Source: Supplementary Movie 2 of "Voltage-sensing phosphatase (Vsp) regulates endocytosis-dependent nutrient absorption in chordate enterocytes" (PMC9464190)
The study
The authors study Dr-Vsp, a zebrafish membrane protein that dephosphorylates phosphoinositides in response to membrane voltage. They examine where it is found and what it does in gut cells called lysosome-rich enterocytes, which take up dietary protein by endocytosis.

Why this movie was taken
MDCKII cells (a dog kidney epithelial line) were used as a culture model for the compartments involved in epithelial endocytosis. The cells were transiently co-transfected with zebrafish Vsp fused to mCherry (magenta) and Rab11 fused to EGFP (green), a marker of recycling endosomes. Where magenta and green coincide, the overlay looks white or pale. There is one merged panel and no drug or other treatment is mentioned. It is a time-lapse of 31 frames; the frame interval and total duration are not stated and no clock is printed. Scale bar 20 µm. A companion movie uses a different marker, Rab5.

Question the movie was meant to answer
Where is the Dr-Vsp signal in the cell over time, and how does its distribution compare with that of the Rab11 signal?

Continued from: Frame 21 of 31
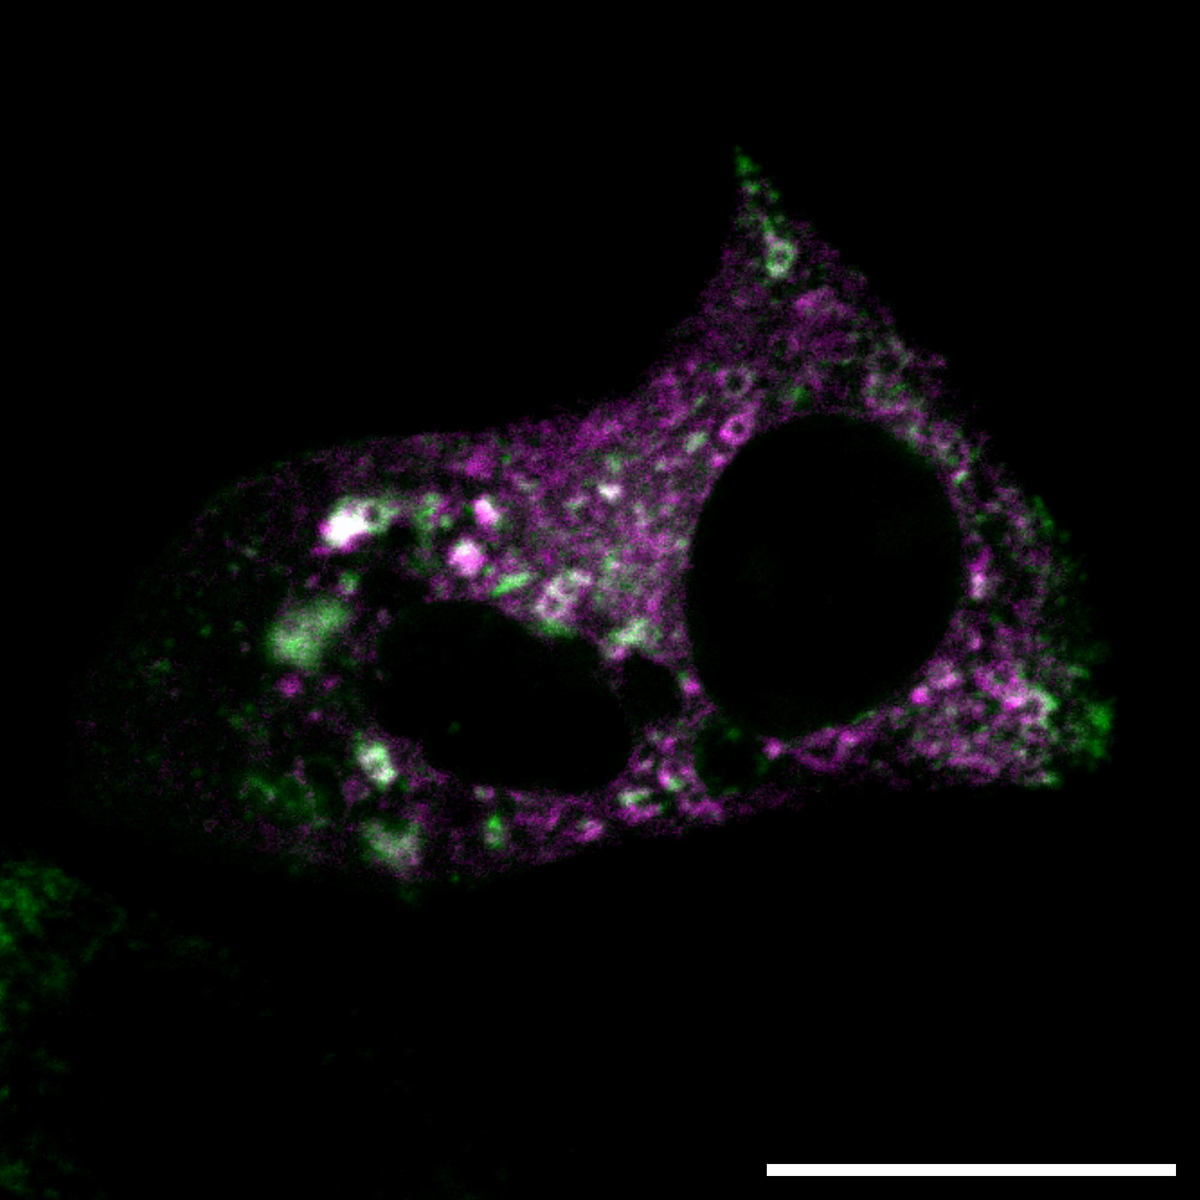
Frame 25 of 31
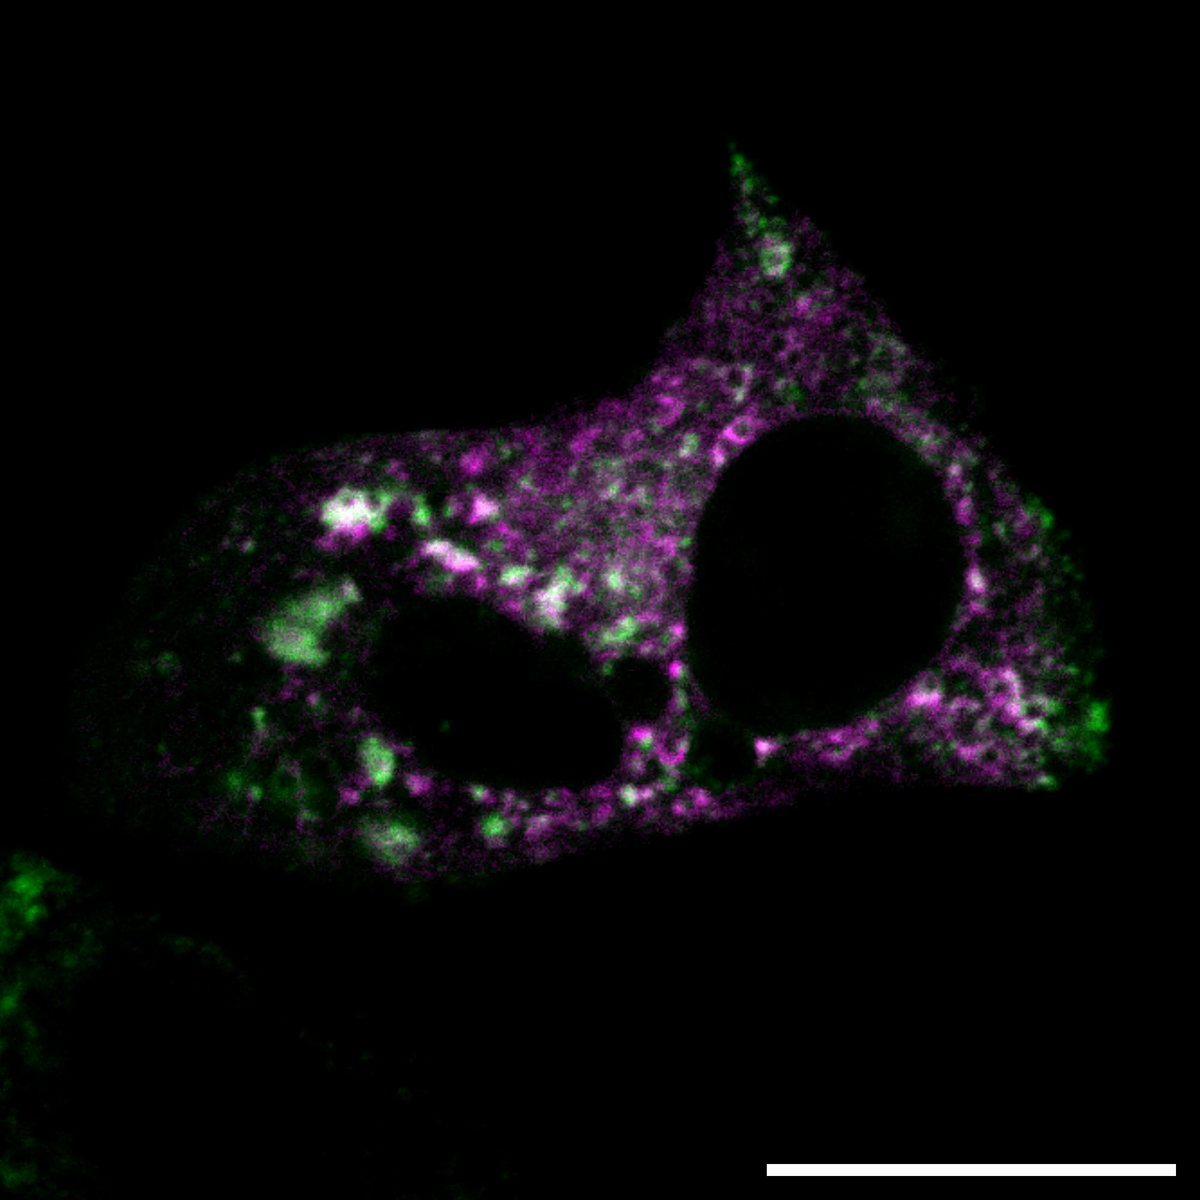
Dr-Vsp and Rab11 keep changing their relative amounts on individual endosomes, so the mixture on each one appears dynamic. The rounded body at the lower edge of the oval nucleus goes on losing Dr-Vsp, by about 30% while Rab11 falls by about 12%, more than the change in the cell overall. This fits sorting away or maturation, though a shift in the focal plane could expose a different part.

The far part of the largest endosome's arm, last seen as faint puncta, sharpens into a short Rab11-rich rod that is briefly hooked toward the body again, then shrinks to a spot standing apart from it. The arm had therefore not simply dispersed; a carrier may have pinched off, although the link between rod and body is never clearly resolved. The body's Dr-Vsp extends beyond its Rab11 on one side.

Above the oval nucleus, the Dr-Vsp-rich spot stretches along the nuclear side into a short rod with both proteins at its core. The other Rab11-rich rod, from the former loop, shortens, turns paler and stays beside the rings, which compact into a mixed mass. This weakens my reading of it as a departing, Dr-Vsp-poor carrier. The Rab11-rich cluster reaches a small mixed punctum, probably by docking. The mainly Dr-Vsp ring beside the round nucleus persists, and Dr-Vsp still forms no continuous surface rim.

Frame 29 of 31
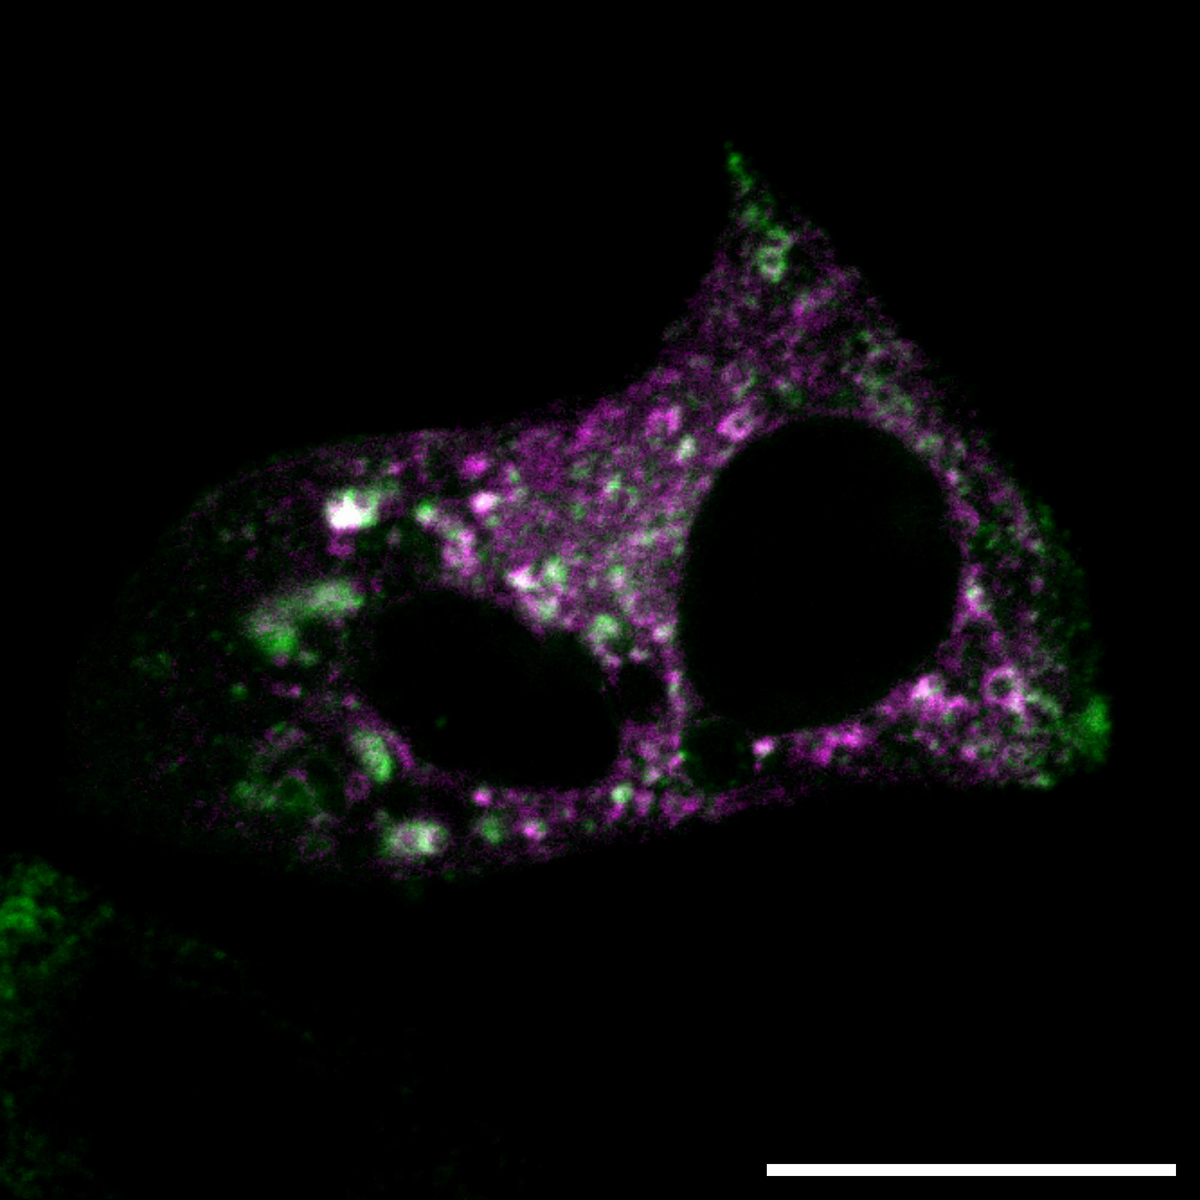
A Rab11-rich spot left by the largest endosome's arm meets a neighbouring Dr-Vsp-rich endosome. The spot comes to touch the near end of the Dr-Vsp-rich rod above the oval nucleus, which then loosens into a chain with the spot at its far end and mixed membrane behind. Contact of this kind could hand membrane or cargo from one endosome to another; in worm gut cells, cargo passes between sorting endosomes and Rab11 vesicles during brief 'kiss-and-run' contacts (PMC9359993). Here only proximity is seen, and the rod may have been several docked vesicles or an endosome that is now tubulating.

The largest endosome compacts while keeping both proteins. Its Dr-Vsp-rich bulge is replaced by a faint separate spot, which could be Dr-Vsp membrane budding off or a vesicle detaching. The Rab11-rich cluster stretches into a bent, tubule-like form, brightest in Rab11 at one end and paler along its arm. The lower ring regains a sharp double-labelled rim around its lumen; both proteins brighten together, so refocusing is more likely than recruitment of Dr-Vsp alone. In the tapering process, a second small ring now abuts the first, by docking or incomplete fission.

Dr-Vsp thus remains internal and only partly overlaps Rab11: the Rab11-rich patch at the far cell margin keeps growing and carries very little of it.

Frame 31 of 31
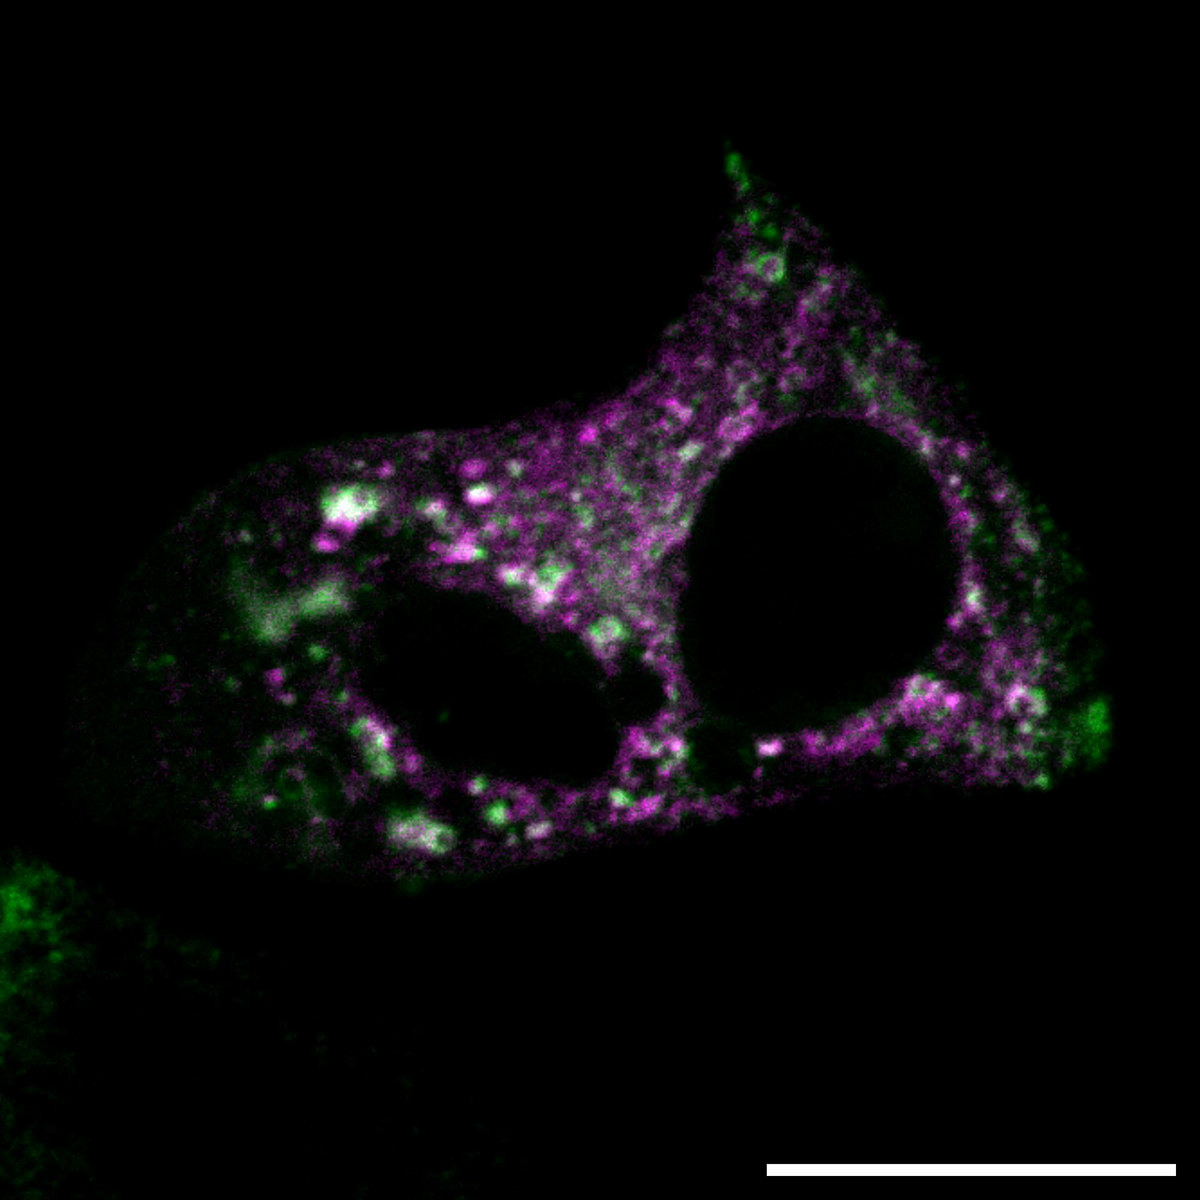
Dr-Vsp and Rab11 end the movie sharing many endosomes, in proportions that keep shifting. The largest endosome retains both, with Rab11 clearer around its edge. The Dr-Vsp-rich spot beside it brightens and stays close, so it is a persistent domain or docked vesicle rather than a carrier seen to leave. The chain above the oval nucleus divides into a mixed punctum and a flattened Dr-Vsp-rich body. The punctum is the formerly Rab11-rich spot at the chain's end, now paler, so it may have gained Dr-Vsp during contact, or simply overlaps a Dr-Vsp vesicle.

Dr-Vsp is bright again at one end of the Rab11-rich body along the oval nucleus. A Dr-Vsp-rich streak had just been lying against this body, so the signal may come from a newly docked vesicle; it does not show that the earlier loss was reversed. The lower ring elongates and again loses its sharp outline, which fits movement through focus. The bent Rab11-rich compartment becomes V-shaped and more diffuse, perhaps also partly leaving focus.

Overall, Dr-Vsp is mainly intracellular: it partly overlaps Rab11 on recycling endosomes, also occupies Rab11-poor membranes, and never forms a continuous surface rim. Over the whole movie Dr-Vsp thins at the cell margins by about a quarter while Rab11 rises there by about as much, and the interior changes less. Its enzymatic effect on these membranes remains untested here.

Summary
Epithelial cells return internalised cargo to the surface through Rab11-bearing recycling endosomes. Phosphoinositides help define these membranes, so a phosphatase such as Dr-Vsp could act wherever it resides. Times are frame numbers, because no interval is given.

At frame 1, Dr-Vsp fills the cytoplasm as fine puncta, probably with some ER protein, and shares larger ring-shaped endosomes with Rab11. By frame 9, the body at the oval nucleus's lower edge, initially mainly Dr-Vsp, carries both. By frame 17, the largest endosome has extended an arm that is relatively Rab11-rich toward its end, while most of both proteins stays in the body. The arm breaks up by frame 21, its far part re-forms as a short Rab11-rich rod (frames 22–24), and the remaining spot touches a neighbouring Dr-Vsp-rich endosome (frames 26–29). Dr-Vsp declines on the body at the oval nucleus's lower edge through frame 29; its brightening by frame 31 may be a vesicle docking there. Throughout, Dr-Vsp-to-Rab11 ratios on single endosomes shift, through sorting, docking, fusion or focal movement, which this single plane cannot separate.

A slower trend runs through the whole movie: in the outermost 1.5 µm of the cell the ratio of Dr-Vsp to Rab11 falls by about 40%, against about 15% in the interior.

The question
Dr-Vsp is mainly intracellular throughout, on puncta and endosomes, with no continuous plasma-membrane rim. It partly overlaps Rab11, well beyond chance: between 38% and 50% of the brightest 5% of Dr-Vsp pixels are also among the brightest 5% for Rab11, against about 6% when one image is shifted. Shared rings are clearest in frames 1, 9 and 17. Other membranes carry mainly Dr-Vsp, including a ring beside the round nucleus in frames 21–25, while a patch at the far cell margin is Rab11-rich from the start and grows from about 1 to 5 µm². A neighbouring cell with Rab11 but almost no Dr-Vsp signal shows that Rab11 fluorescence does not leak appreciably into the Dr-Vsp channel.

The companion Rab5 movie gives nearly the same overlap by the same measure, so Dr-Vsp is not selective for recycling endosomes: it appears spread across early and recycling compartments. The location question is answered clearly for this one cell or cell pair, the comparison less so, because resolution cannot exclude close docking and Dr-Vsp is overexpressed. A small surface pool remains possible. Enzyme activity is not addressed.

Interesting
First, Dr-Vsp thins while Rab11 accumulates at the far margin and at the tip of the tapering process. Dr-Vsp might be excluded from late recycling carriers or move inward. However, the Rab5 cell shows a similar edge trend, so it is not specific to Rab11, and focal drift or unequal fading could contribute, although interior Dr-Vsp fades little. The pattern is fairly certain, the cause is not; TIRF imaging with labelled transferrin, surface-Vsp antibody uptake and swapped fluorophores would test it.

Second, the largest endosome's arm (frame 17) and the later contact of its remnant with another endosome suggest exchange between compartments. In worm gut cells, cargo passes between sorting endosomes and Rab11 vesicles during kiss-and-run contacts (PMC9359993). Confidence is low, since docked vesicles look similar and the body's signal is clipped; fast volumetric super-resolution imaging would show whether membrane is continuous.

Third, several double-labelled rings are roughly 1–1.5 µm from rim to rim, and signal-free round spaces persist near both nuclei. Dr-Vsp activity might enlarge endosomes, but overexpression of either protein could too, and the dark spaces may be unrelated vacuoles. Confidence is low; compare Rab11-only cells, catalytically dead Dr-Vsp and expression-matched wild type, using PI(3)P and PI(3,5)P2 sensors.

